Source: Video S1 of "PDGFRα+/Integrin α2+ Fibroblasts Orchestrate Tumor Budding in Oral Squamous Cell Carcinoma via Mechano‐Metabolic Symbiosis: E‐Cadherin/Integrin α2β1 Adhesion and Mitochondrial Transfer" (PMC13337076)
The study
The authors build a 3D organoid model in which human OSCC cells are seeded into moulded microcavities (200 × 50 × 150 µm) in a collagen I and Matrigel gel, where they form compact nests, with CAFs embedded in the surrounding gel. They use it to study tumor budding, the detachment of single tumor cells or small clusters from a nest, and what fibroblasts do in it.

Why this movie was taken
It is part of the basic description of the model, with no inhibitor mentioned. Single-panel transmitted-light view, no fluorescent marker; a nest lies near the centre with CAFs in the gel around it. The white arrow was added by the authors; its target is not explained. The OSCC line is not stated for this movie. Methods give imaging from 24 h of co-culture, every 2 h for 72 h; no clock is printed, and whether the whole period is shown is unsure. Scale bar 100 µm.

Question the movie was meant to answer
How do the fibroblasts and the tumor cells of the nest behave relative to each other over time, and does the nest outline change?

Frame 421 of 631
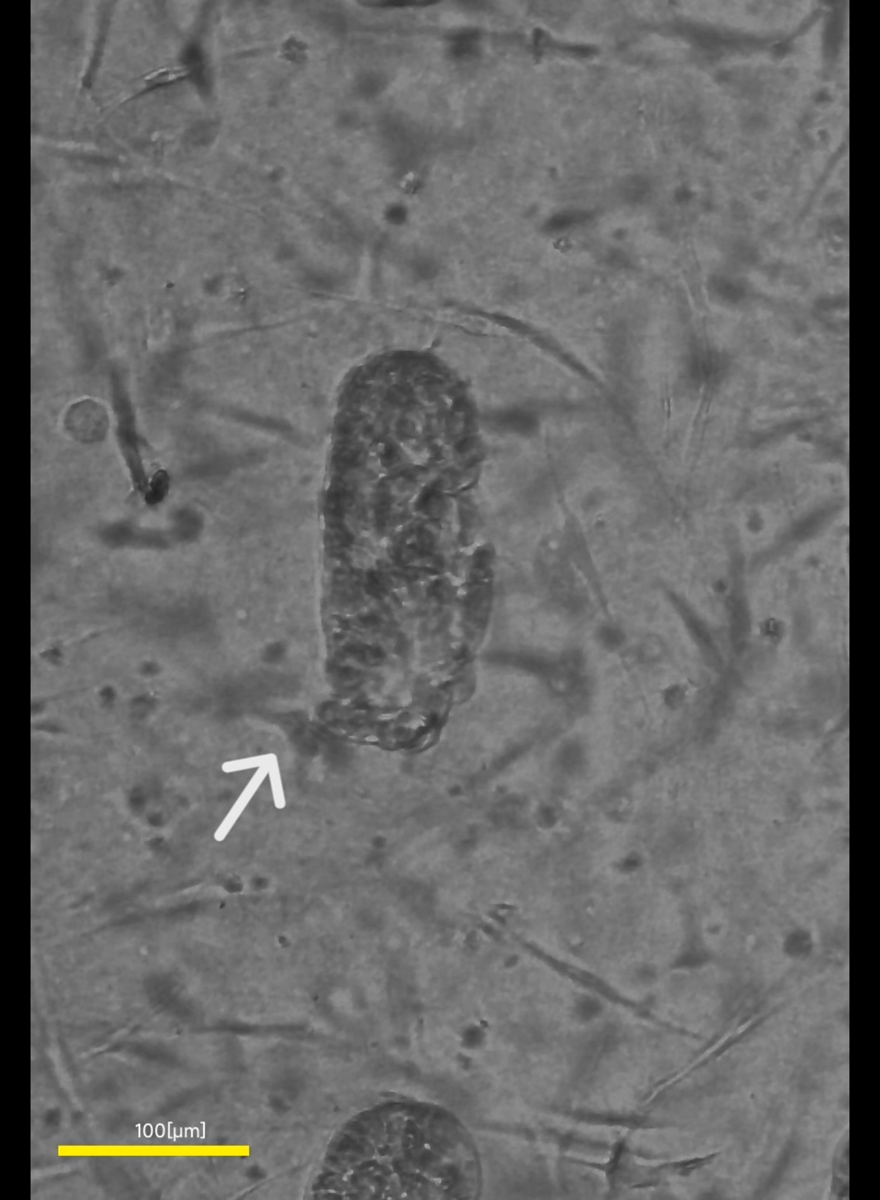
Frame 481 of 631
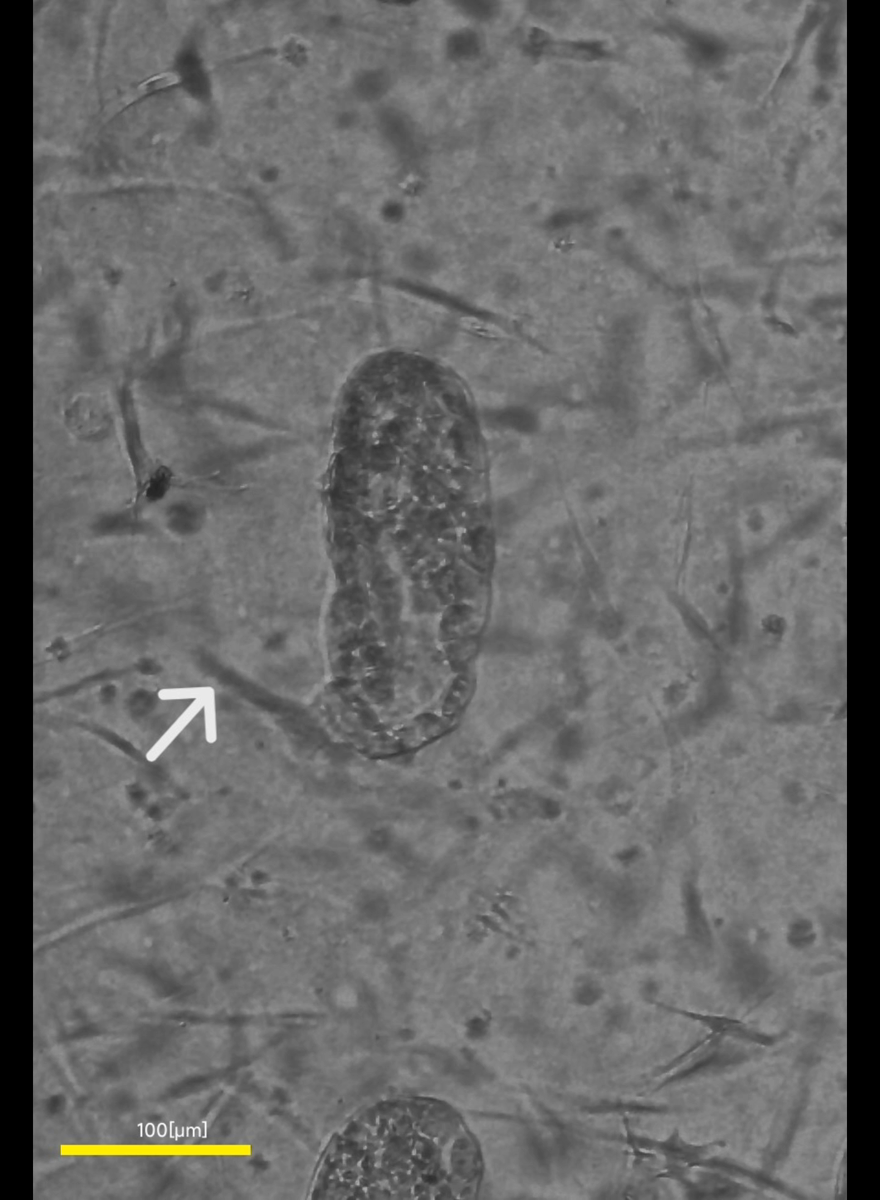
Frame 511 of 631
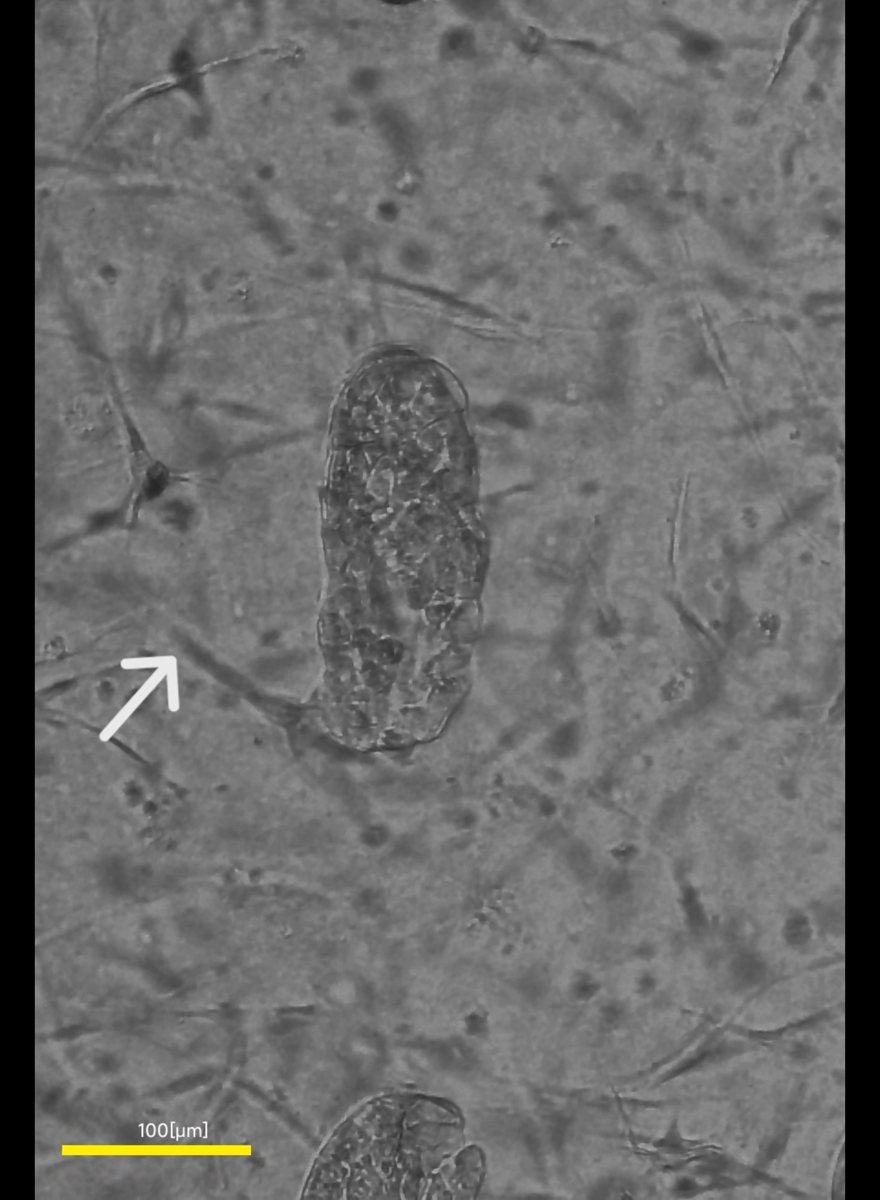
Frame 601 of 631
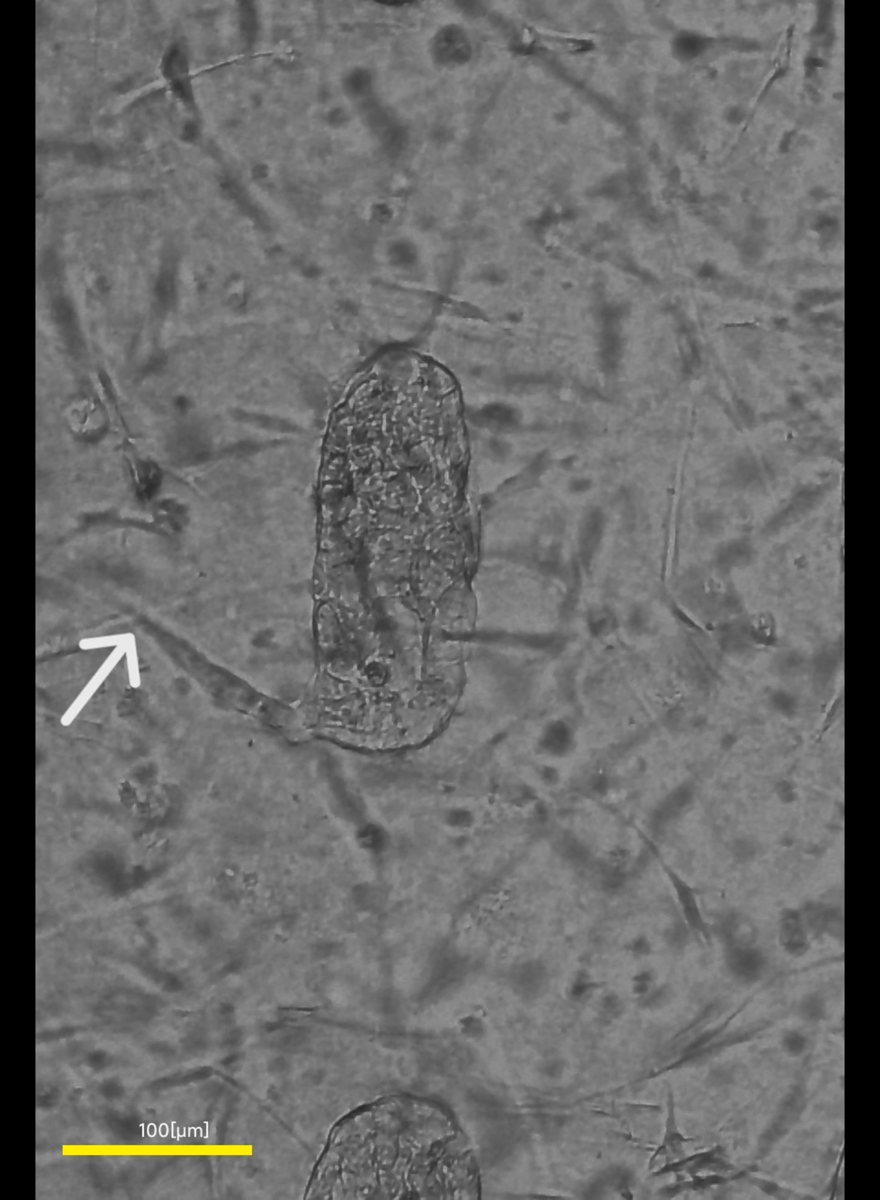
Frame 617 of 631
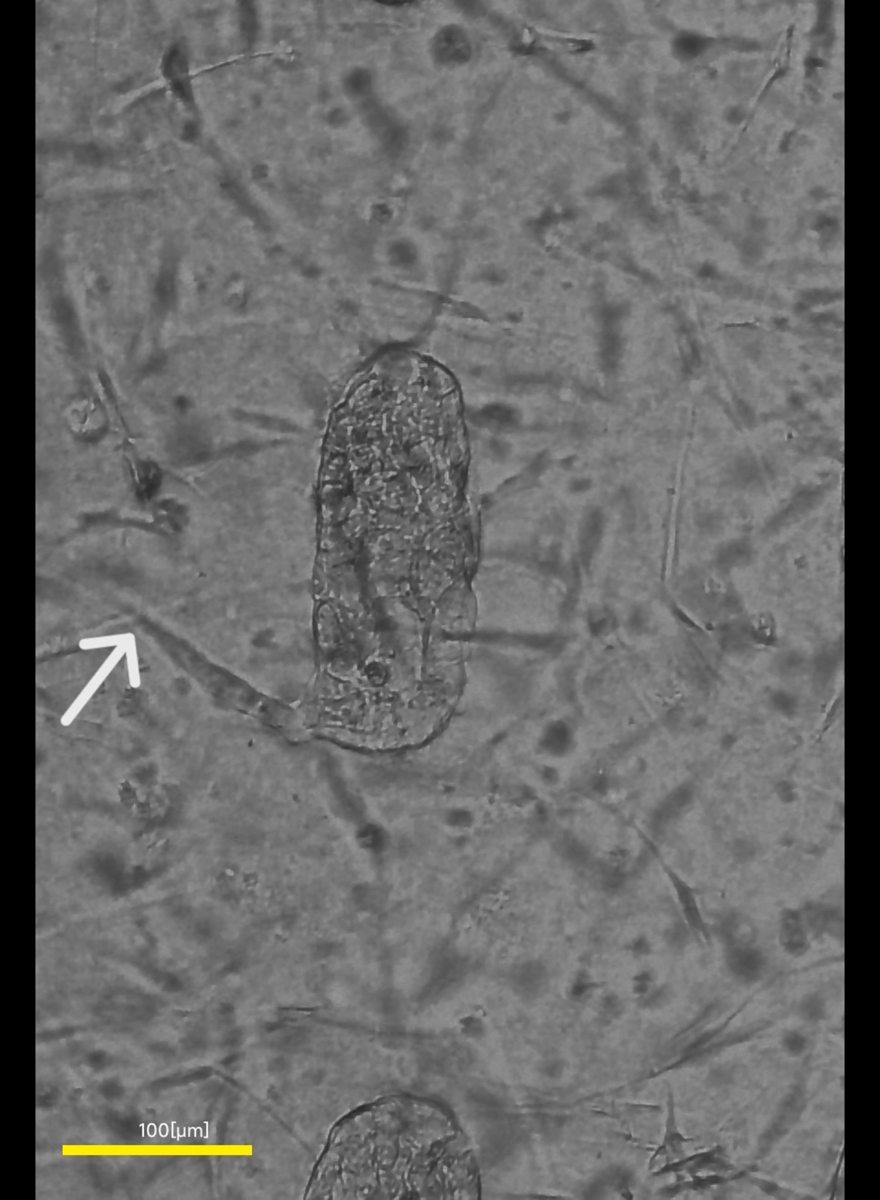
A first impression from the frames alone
A broad, internally partitioned segment grows from the nest corner behind the outward-stretching CAF. Frames: at 511-529 only a thin CAF end meets the corner. From 546 a wider, sharp-edged segment with pale compartments lies between nest and CAF, continuous with the nest margin and longer by 601. Inference: one to a few carcinoma cells probably follow the CAF as an attached strand, a possible stage before budding. Known: CAFs lead collective invasion in other carcinoma models. Alternative: the segment is the CAF's own inner end coming into focus, because focus clearly changes late in the movie.

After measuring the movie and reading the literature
Tumor strand may trail a departing fibroblast
In one nest, a broader piece continuous with the tumor edge extends along a fibroblast that is stretching away, probably tumor cells following it, which is the behaviour the authors themselves describe for this video, although nothing here labels the cells.

First, what is missing: these movies carry no label, so the test that matters, whether the segment holds carcinoma nuclei, cannot be run, and no fibroblast-free movie exists for comparison.

A fibroblast approaches the lower corner of the nest, stays, then stretches back out. The first reader saw a broad, partitioned segment appear between them from frame 541. The movie is 21 stills held for 30 frames each, so this is one event at three time points.

The observation holds. At 511 a thin process meets the corner; at 541 a wider, sharp-edged piece continuous with the nest is there. After registration and straightening, the wide zone moves outward: at 105-125 px along the trace the median width goes 9.6, 9.0, 12.2, 16.0 µm for 511, 541, 571, 601, and at 125-145 px 8.0, 8.8, 8.0, 12.8 µm. Two of two usable control fibroblasts did not widen; a third could not be traced.

Several results cut against a simple growing strand. Close to the nest the width does not increase after 541 (16.5, 14.9, 14.9 µm), and at 601 the widest point lies away from the nest, as a fibroblast body moving along its own process would give. Some 601 values vary with the tracing settings. Sharpness also rose between the images of 481 and 541, and a blurred wide base was faintly visible at 511, so the abrupt onset is partly optical; after 541 focus was nearly steady.

I still favour carcinoma cells trailing an attached fibroblast, at about 65%, because the piece is continuous with the nest and the one other movie, S2, shows a similar sequence ending in a granular, nest-like strand. Sharpness rose in S2 too, and its widths could not be measured reliably. The fibroblast's own body remains a live rival at about 25%. Pulling, crawling, adhesion and detachment are untested here.

The idea is the paper's own. It cites this video for fibroblasts that retract while adhering and pull tumor cells outward, and names collective budding as the predominant form. The nearest independent paper I opened, PMC7140612, filmed labelled CAFs leading strands of head and neck carcinoma cells. Figures could not be displayed; all four supplements were opened as text.

Verdict: observation confirmed with a focus caveat, interpretation plausible but unproven in this movie, novelty none beyond the measurements.

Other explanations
1. The CAF's own body or thick inner end moving along its process: about 25%. For: at 601 the widest point is away from the nest, and the part next to the nest does not widen after 541; dark granules fit a fibroblast body; no marker. Against: continuity with the nest margin, pale compartments, the S2 counterpart. Not excluded.
2. Focus alone: about 7%. For: sharpness rises 481-541 and wide edges are faint at 511; S2 sharpness rose as well. Against: outward shift after 541 at near-steady focus; 2 of 2 usable control fibroblasts unchanged.
3. A second CAF sliding along the first: about 3%. Another fibroblast touches the corner but points downward.

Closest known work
PMC13337076 (source, opened): same video, same behaviour, same explanation; left over here are only the width traces and the focus warning.
PMC7140612 (opened), nearest independent paper: head and neck squamous carcinoma plus labelled CAFs in mixed spheroids in collagen; protrusions led by one CAF and followed by carcinoma cells, about 90% CAF-led. Differs: cells mixed from the start, no distant CAF arriving and leaving.
PMC10805323 (opened in part): fibroblast contact and contractility shape mammary epithelium into branches; non-cancer tissue.
PMC5831988 was tried from memory and not available.

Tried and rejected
Unconstrained edge finding jumped to halos and the drawn arrow. The third control fibroblast trace left the cell. Automatic S2 strand widths were not valid, giving wide values before the strand was clear. Texture inside the segment was too affected by focus to identify cell type. Registration on gel and nest agreed within 2 px for 511-601 but not for 451-481, so earlier images were judged by eye. Figures could not be displayed.

